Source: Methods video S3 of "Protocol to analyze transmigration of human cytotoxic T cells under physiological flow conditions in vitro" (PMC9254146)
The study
The authors describe an in vitro assay in which human CD8+ cytotoxic T cells (CTL), isolated from blood and rested overnight, are flowed over a monolayer of human umbilical vein endothelial cells (HUVEC) in a plastic channel slide. In the standard protocol the HUVEC are inflamed with TNFα (10 ng/mL, 16-20 h) and shear stress is about 0.7-1 dyn/cm². Each CTL is followed individually and its behaviour scored by eye.

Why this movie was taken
It is an example clip for learning to score single CTL. It is one small greyscale field, apparently phase contrast as in the protocol, with no fluorescent marker evident. CTL above the monolayer generally look bright; CTL beneath it look evenly dark, although flattened CTL on top can also darken. The protocol records every 5-10 s for 15-30 min; the interval, duration and scale of this clip are not stated, and no clock is printed.

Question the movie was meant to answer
How does a CTL behave after contacting the endothelium, does it cross, and if so, where relative to the endothelial cell borders?

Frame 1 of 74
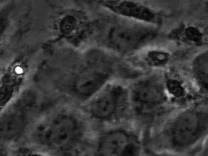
The endothelium here is a confluent HUVEC sheet standing in for an inflamed vessel wall: broad, thin cells whose nuclei show dark nucleoli, seen by refraction alone. If the standard TNFα treatment was used, NF-κB signalling should have driven E-selectin, ICAM-1 and VCAM-1 onto the endothelial surface. In other work, CTL are slowed by selectins, then arrest as chemokine or adhesion signals activate LFA-1 and VLA-4, crawl on ICAM-1 and VCAM-1, and cross either between endothelial cells, through loosened VE-cadherin junctions, or directly through one cell's body. Shear tests adhesion and promotes crawling and crossing. The clip asks which of these steps a single CTL completes, and by which route.

At the start, several compact cells, much smaller than the endothelial cells, already sit on or in the sheet. The angular, mostly dark cell with a small pale centre is probably a CTL that has already arrested and spread; its darkness could mean flattening on top or a position partly beneath, and one frame cannot separate these. Its nearby dark, granular neighbours may be other CTL or retracted endothelial cells. The tiny, very bright body near the far edge stands high above the sheet, perhaps a rounded, loosely attached cell or debris. No crossing can be scored yet.

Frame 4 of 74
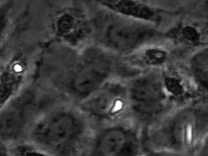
The first clear arrival from the flow has reached the endothelium: a bright, compact cell, probably a CTL, absent until this frame, now lies over one endothelial cell body beside its nucleus. Its brightness places it on top of the sheet. Its crisp outline means it moved little during the exposure, so it has probably been captured. One frame cannot separate firm arrest from slow rolling, nor tell whether its tapered end is a tether pulled out under shear or early polarisation. If the HUVEC were inflamed as usual, selectins or VCAM-1 would be likely first holds, before activated integrins secure it.

A second bright body appears as a straight streak, probably a CTL carried by the flow and smeared by its own motion, which would reveal the flow axis.

The cells already present keep their places relative to the endothelium, so they resist the shear. The angular dark cell now seems a less certain CTL, since it was there before this arrival and looks quite different.

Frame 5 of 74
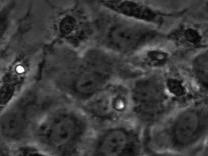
The captured CTL has held against the flow for a full interval and is probably starting to spread. It stays over the same endothelial cell, beside the nucleus, once the small shift shared by the whole field is discounted, which favours arrest over rolling. Its tapered end is gone, and its bright area has shrunk to an off-centre cap within a darker rim. The other bright body, near the far edge, has not dimmed, so a general focus change is unlikely to explain this. The CTL is probably lowering and widening its contact: in other work, activated LFA-1 and VLA-4 bind ICAM-1 and VCAM-1 while actin pushes the cell edge outward. The lost taper fits a released tether or a retracted tail. Darkening here does not show crossing, since flattened CTL on top also darken.

The streaked body has gone, exposing an intact endothelial nucleus, so it was probably a cell passing in the flow without stable capture.

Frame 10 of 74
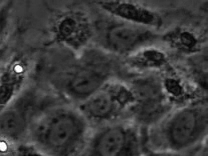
The captured CTL has gone from perching on the endothelium to flattening and beginning to move. Its last bright cap disappears almost at once, leaving a pale centre in a dark rim. It then turns angular and mostly dark, and shifts about one cell width from the endothelial nucleus toward that cell's margin. This fits integrin-anchored crawling, with actin driving the irregular edge. Crossing could look similar, but its rim and centre are still uneven, so neither crossing nor route can be scored.

It now resembles the older angular dark cell, whose pale centre has also dimmed, so my earlier doubt that this was a CTL is weakened.

A rounded bright cell creeps toward the field edge, probably a newly arrived CTL rolling or loosely held. A similar one appeared and left earlier, possibly the same cell.

Elsewhere, a dark seam between endothelial cells breaks up and fades without a visible CTL there. Neighbouring lamellipodia are probably resealing a gap, although a withdrawing thin process is possible.

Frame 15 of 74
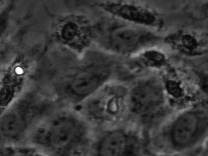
The captured CTL is still crawling on the endothelium and has turned back. It leaves the cell margin, returns toward the same endothelial nucleus and continues past its side. On the way its edge becomes concave, then its body gathers into a compact form, and finally it lengthens with a thin arm trailing toward where it came from. Actin protrusion is probably pushing the front while myosin contraction draws in the rear, and integrin bonds hold the cell against shear. The arm may be a uropod or a late-releasing adhesion.

Its centre brightens again inside a dark rim while neighbouring cells change little. This suggests the body has thickened on top, so the earlier darkening was probably flattening rather than crossing. The faint grey patch beside it does not suggest a partial crossing: a dark patch already lay there in the endothelial cell before the CTL landed, so it is probably endothelial cytoplasm uncovered as the CTL moved off.

The rounded cell at the field edge leaves quickly, which favours rolling or loose attachment over arrest.

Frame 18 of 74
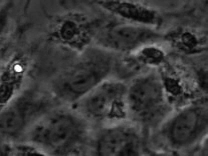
The CTL is still crawling on the same endothelial cell, now away from the nucleus and toward the cell's opposite margin, and it flattens again as it goes. Its long body first shortens into a compact form with a narrow point trailing behind, then squares off. It next spreads into a triangle with a broad side facing the margin and a narrow, slightly hooked rear. Probably myosin contraction gathered the body and drew in the tail, then branched actin widened the front while remaining integrin bonds held the rear. The concave sides suggest tension between these anchor points.

Its pale centre persists through the compact phase and fades abruptly as the triangle forms. The same cell has already darkened and rebrightened once, so thinning on top remains the simplest reading. Pushing beneath the endothelium is possible, but the interior is not evenly dark, so crossing is not yet scorable. The front approaches the border without clearly reaching it.

The older dark cells hold their places, so this change belongs to the CTL.

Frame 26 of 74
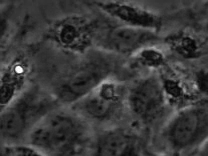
The CTL abandons its approach to the far margin and reverses, passing alongside the endothelial nucleus to the border on the other side of the same cell. I misread its narrow, hooked end as only a rear: that end becomes the new front. It splits into two arms while a third still reaches back, so several actin-driven protrusions probably compete. The arm nearest the nucleus then widens, the others withdraw, and the body follows with a trailing stalk toward where it came from. The stalk shortens as the body becomes a teardrop, then a squarish shape, as expected if myosin contraction pulls the rear free of its integrin bonds.

The leading lobe is briefly almost evenly dark, which could be a thin lamella or a probe beneath the endothelium. The centre then brightens within a dark rim before dimming again, favouring a CTL still on top. Reaching the border raises the possibility of paracellular crossing, but none is visible yet.

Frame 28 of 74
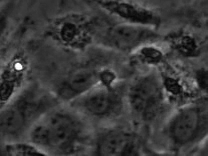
The CTL carries on through the border it had reached: its body now lies over the neighbouring endothelial cell, while a narrow stalk still reaches back across the junction to the first. It first rounds up at the border with a bright halo and pale centre, so it was still thick and on top there. Its front then broadens on the far side, the halo fades and the centre dims. Actin probably pulls the front onto new integrin contacts while myosin draws in the rear.

The narrow neck falls right at the junction, as it would if the CTL were squeezing between the two cells. A trailing uropod crossing over the surface would look the same, and this cell has darkened and rebrightened before. Its interior is still uneven, so paracellular crossing is possible but not yet scorable.

Another bright, round cell, probably a CTL, appears over the sheet and is gone one frame later. Its sharp outline suggests a brief tether or slow roll without lasting arrest.

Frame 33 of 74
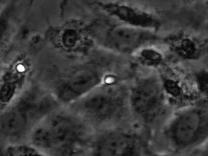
The CTL has not crossed: it pulls in its tail, draws back from the neighbouring endothelial cell and rounds up on top of the border it had passed. The stalk first thins to a thread while the body becomes rounder, then the body is briefly angular again as its centre brightens. The stalk disappears, and the cell ends level with the seam as a compact, brilliant body in a dark rim, brighter than at any time since capture. The older dark cells do not brighten with it, so this is a real gain in height. Probably myosin contraction freed the rear and rounded the cortex as integrin contacts shrank.

This weakens my suggestion that the neck was squeezing between the cells; a uropod trailing over the junction fits better, though a failed probe remains possible. A small dark spot stays where the tail ended, perhaps a membrane remnant or an endothelial structure.

The CTL still holds against the flow beside the junction, so it may be pausing there, probing from its underside, or loosening its grip.

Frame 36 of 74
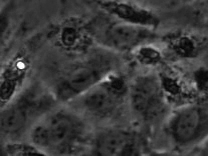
The CTL now appears to be crossing, and the rounded, bright pause was probably the stage just before it. Its bright body first shrinks slightly. An evenly dark lobe then emerges beside it, back on the side of the endothelial cell it first landed on, while a pale remnant stays at the border. One frame later most of the cell is dark, with only a small stub left there. Earlier darkening kept an uneven centre; this time volume seems to pass from a high body into a low one through a fixed point, and the bright cell near the far edge stays bright, so focus is not the cause.

The CTL has therefore passed over the border, turned, and probably slipped under the very cell it had crawled on. Neutrophils on endothelium under flow often do the same, and tend to go under whichever cell extends a protruding edge at the junction [PMC8437435]. Such an edge cannot be seen here.

The fixed point lies at the end of the visible endothelial seam, favouring a paracellular route, though a transcellular pore close beside the junction is possible without a VE-cadherin marker. Actin probably extends the lobe while myosin squeezes the nucleus and rear through. The stub is probably the uropod, so crossing looks nearly complete but not finished.

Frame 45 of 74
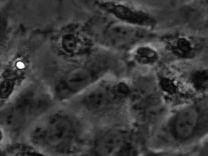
The CTL has probably finished crossing and is now moving beneath the endothelial cell it first landed on. Its pale stub at the border is gone within a few frames, as expected if myosin contraction pulled the uropod through. Unlike in its earlier flattenings, the body stays low and almost evenly dark, without regaining a bright cap. It first lengthens, becomes a wedge and then rounds into a compact form as it moves away from the entry point toward that cell's next border. Below the sheet it probably crawls on matrix and the endothelial underside, out of the shear.

The bright patch at the entry point fades to an ordinary pale seam, consistent with the uropod leaving and the endothelial cells closing behind it. Entry at the seam's end still favours a paracellular route, without proving it.

Elsewhere, one granular dark cell creeps along together with its surrounding granules, moving slowly against its neighbours, so not every older cell is fixed. A rounded, haloed body, possibly another CTL, enters at the field edge.

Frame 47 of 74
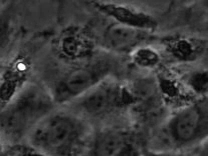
The CTL keeps crawling, probably beneath the endothelium, and turns sharply polarised again. From its compact form it first stretches into a smooth, dark oval, then becomes a wedge with a broad base leading along the border between the endothelial cell it landed on and the next one, and a narrow tip behind. Its advance exceeds the small drift of the whole field. Actin probably widens the front while myosin and the last rear adhesions draw out the tail.

A small bright point appears at the tail tip as the wedge forms, while the body stays dark. It could be a uropod bulging upward, endothelial membrane lifted over it, or a tail still caught in an opening. That last possibility makes my "finished crossing" slightly less secure, although the low, dark body still favours a cell beneath the sheet.

The haloed body at the field edge is gone within one frame, so it was probably rolling or loosely held, without lasting arrest.

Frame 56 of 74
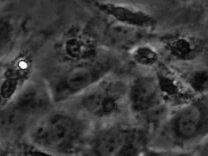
The CTL stays under the endothelium, most likely, and turns away from the border it was following, crawling toward the same nucleus beside which it had first landed. It is probably now retracing, from below, ground it had crawled over on top. It draws its wedge into a compact body, swings its tail around to face the border, and slows and spreads as it nears the nucleus. Probably actin opens a new front while myosin pulls in the rear. The nucleus may be an obstacle above the CTL, but the frames cannot show whether it causes the slowing.

The bright tail point travels with the CTL and shrinks, which weakens my idea of a tail caught in the entry opening; a uropod or a fold of lifted membrane fits better. The body finally turns star-shaped and paler at its centre, perhaps thinning around its own nucleus, with spikes that could be filopodia or retraction fibres. Unlike on the surface, no bright cap returns, so re-emergence is unlikely.

A pale seam sharpens along the border as the CTL leaves, perhaps endothelial edges settling back together, though a slight focus change could contribute.

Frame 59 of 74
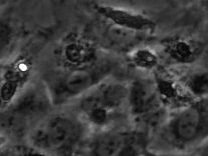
The CTL ends its pause beside the endothelial nucleus and crawls on, most likely still beneath the sheet, passing the nucleus toward the far side of that endothelial cell. It first stays in place, star-shaped with its pale centre. It then becomes a broad, mottled dark body with a point left toward its former position, and finally gathers into a compact, dark, rounded cell about one body width away, well beyond the field's drift. Probably new actin protrusions took hold ahead, while myosin drew in the spikes and thickened the body. This makes retraction fibres a likelier reading for some of the spikes.

A short pale streak now trails behind, probably a uropod or a fold in the endothelium above. The body stays dark as it rounds, unlike its bright rounding before crossing, which supports its remaining below. The pale patches ahead were already present, so they are not evidence of a new opening.

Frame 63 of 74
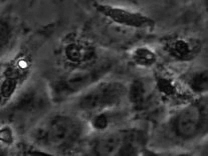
The CTL keeps crawling, most likely beneath the sheet, away from the endothelial nucleus it passed. It advances a little over half a body width once the field's drift is discounted. It stays compact and becomes rounder, probably because myosin tension holds the cortex in while small actin protrusions pull it forward. Its centre pales slightly within a dark rim but no bright cap appears, so re-emergence remains unlikely.

The pale streak behind it brightens, then thins and stays nearly fixed to the endothelium as the CTL draws away. That weakens my uropod reading: a fold in the endothelium settling behind the cell fits better, although a shed membrane remnant is possible. A pale patch also sharpens beside the CTL, perhaps endothelium lifted at its edge or simply its phase halo.

A second haloed cell, probably a CTL, edges into the field and turns angular, with a pale interior and dark rim. It lingers over several frames, which suggests crawling on top rather than rolling past.

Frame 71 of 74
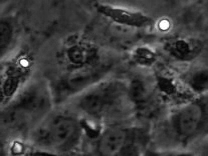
The CTL turns aside from its path and wedges itself between two endothelial nuclei, most likely still beneath the sheet. It squares up, bends into a crescent, then stretches, pushing one end out as a thin dark arm. Its body shifts by about one width. The pale patch beside it brightens but stays nearly fixed to the endothelium while the CTL curls around it. This suggests a bulge of lifted endothelium or an obstacle, and weakens the phase-halo reading. Partial re-emergence is possible, though the body stays dark.

I was wrong that the trailing streak had settled: it shortens to a point and follows the CTL, so a uropod or moving membrane fold fits better.

The second CTL crawls farther in, changing angles, then slows. Its interior abruptly brightens within a dark rim, probably as it thickens on top of the sheet.

Another round, brilliant cell, probably a CTL, arrives late and moves about one diameter in the next frame, so it is rolling or loosely tethered, without arrest so far.

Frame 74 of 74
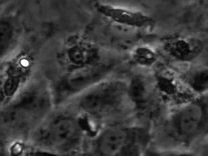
The CTL turns its new arm into its front and squeezes on between the two endothelial nuclei, most likely still beneath the sheet. The arm thickens while the opposite end narrows to a hooked tail, so the cell's bulk shifts toward the arm, probably as actin widens that end and myosin pushes the contents forward. The pale patch narrows to a strip along the CTL's concave side. Changing its shape with the cell favours lifted endothelium over a fixed obstacle, though a raised part of the CTL is possible.

The round, brilliant cell moves more than another diameter, passes beside an older dark cell and is then gone, supporting loose tethering or rolling without arrest. The second CTL barely moves and its interior dims partly, as if settling on top; it cannot be scored as crossed.

The clip's best score for the followed CTL is arrest, crawling with reversals, then crossing, probably paracellularly at a seam's end and back under the endothelial cell it had landed on. Without a junction marker, a nearby transcellular pore is not excluded.

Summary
An inflamed endothelium captures passing T cells from flow, and adhesion then lets some crawl and cross. Adhesion molecules and forces were not visible here; integrins, actin and myosin are inferred from other work. Times are frame numbers, as no interval is given; about one frame in six repeats the one before it.

One probable CTL lands on an endothelial cell by frame 4, resists the flow by frame 5 and flattens by frame 10. It crawls with reversals until frame 26, darkening and rebrightening on top. By frame 28 it passes over a border onto the neighbouring cell, and by frame 33 it has drawn back and rounded up brightly on that border. Over frames 34-36 its volume appears to pass from this bright body into a dark lobe beneath the endothelial cell it first landed on. The remaining stub disappears within a few frames, by 45. The CTL then stays dark and crawls, probably below the sheet, pausing near that cell's nucleus at frame 56 and ending wedged between two nuclei at frame 74. Other bright cells mostly pass without arrest; one late arrival remains on top.

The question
The movie answers this partly. The followed CTL arrests (frames 4-5), crawls (5-33) and most likely crosses (33-36), finishing by about frame 45. The best evidence is the bright body at the border in frame 33, its transfer into a dark lobe by frame 36, and an interior that then stays darker than at any earlier time, with no bright cap even when the cell rounds up at frame 59. Flat, dark CTL in the protocol's untransmigrated examples brighten again; this one did not within the clip. Earlier darkening, around frames 10 and 18, was reversible flattening and would have been a false score. The crossing point lies at the end of a visible endothelial seam, favouring a paracellular route. So does the behaviour: the CTL polarises and crawls on top first, whereas in the protocol's transcellular example the CTL stays round and darkens close to where it settled. Without a junction marker or depth information, a transcellular pore close to the seam remains possible.

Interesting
1. The CTL retracts its tail and rounds up at the border just before crossing (frames 28-36). It may be gathering volume to push through, or responding to a permissive junction. I am confident of the rounding, unsure of its role. Tests: score many crossings, image CTL myosin and endothelial VE-cadherin together, and inhibit ROCK in the CTL alone.

2. The CTL passes over the border, turns back and goes under the same cell it had crawled on (frames 26-36). Neutrophils often do this, slipping beneath a protruding endothelial edge [PMC8437435], so this cell's edge may overlap its neighbour. Alternatively the CTL tried other sites first; in another assay, T-cell probes sometimes withdrew on meeting endothelial focal adhesions [PMC5810271]. Fairly sure of the path, unsure of the cause. Test: label the two endothelial membranes differently, add live VE-cadherin and a focal adhesion marker, and ask which cell's edge lies on top.

3. After probable crossing, the CTL keeps migrating, and a pale patch narrows beside it as it wedges between nuclei (frames 63-74). It may lift the endothelium and be steered by nuclei. Low confidence; the patch could be CTL. Test: confocal imaging with separate membrane labels for each cell type and a nuclear marker.

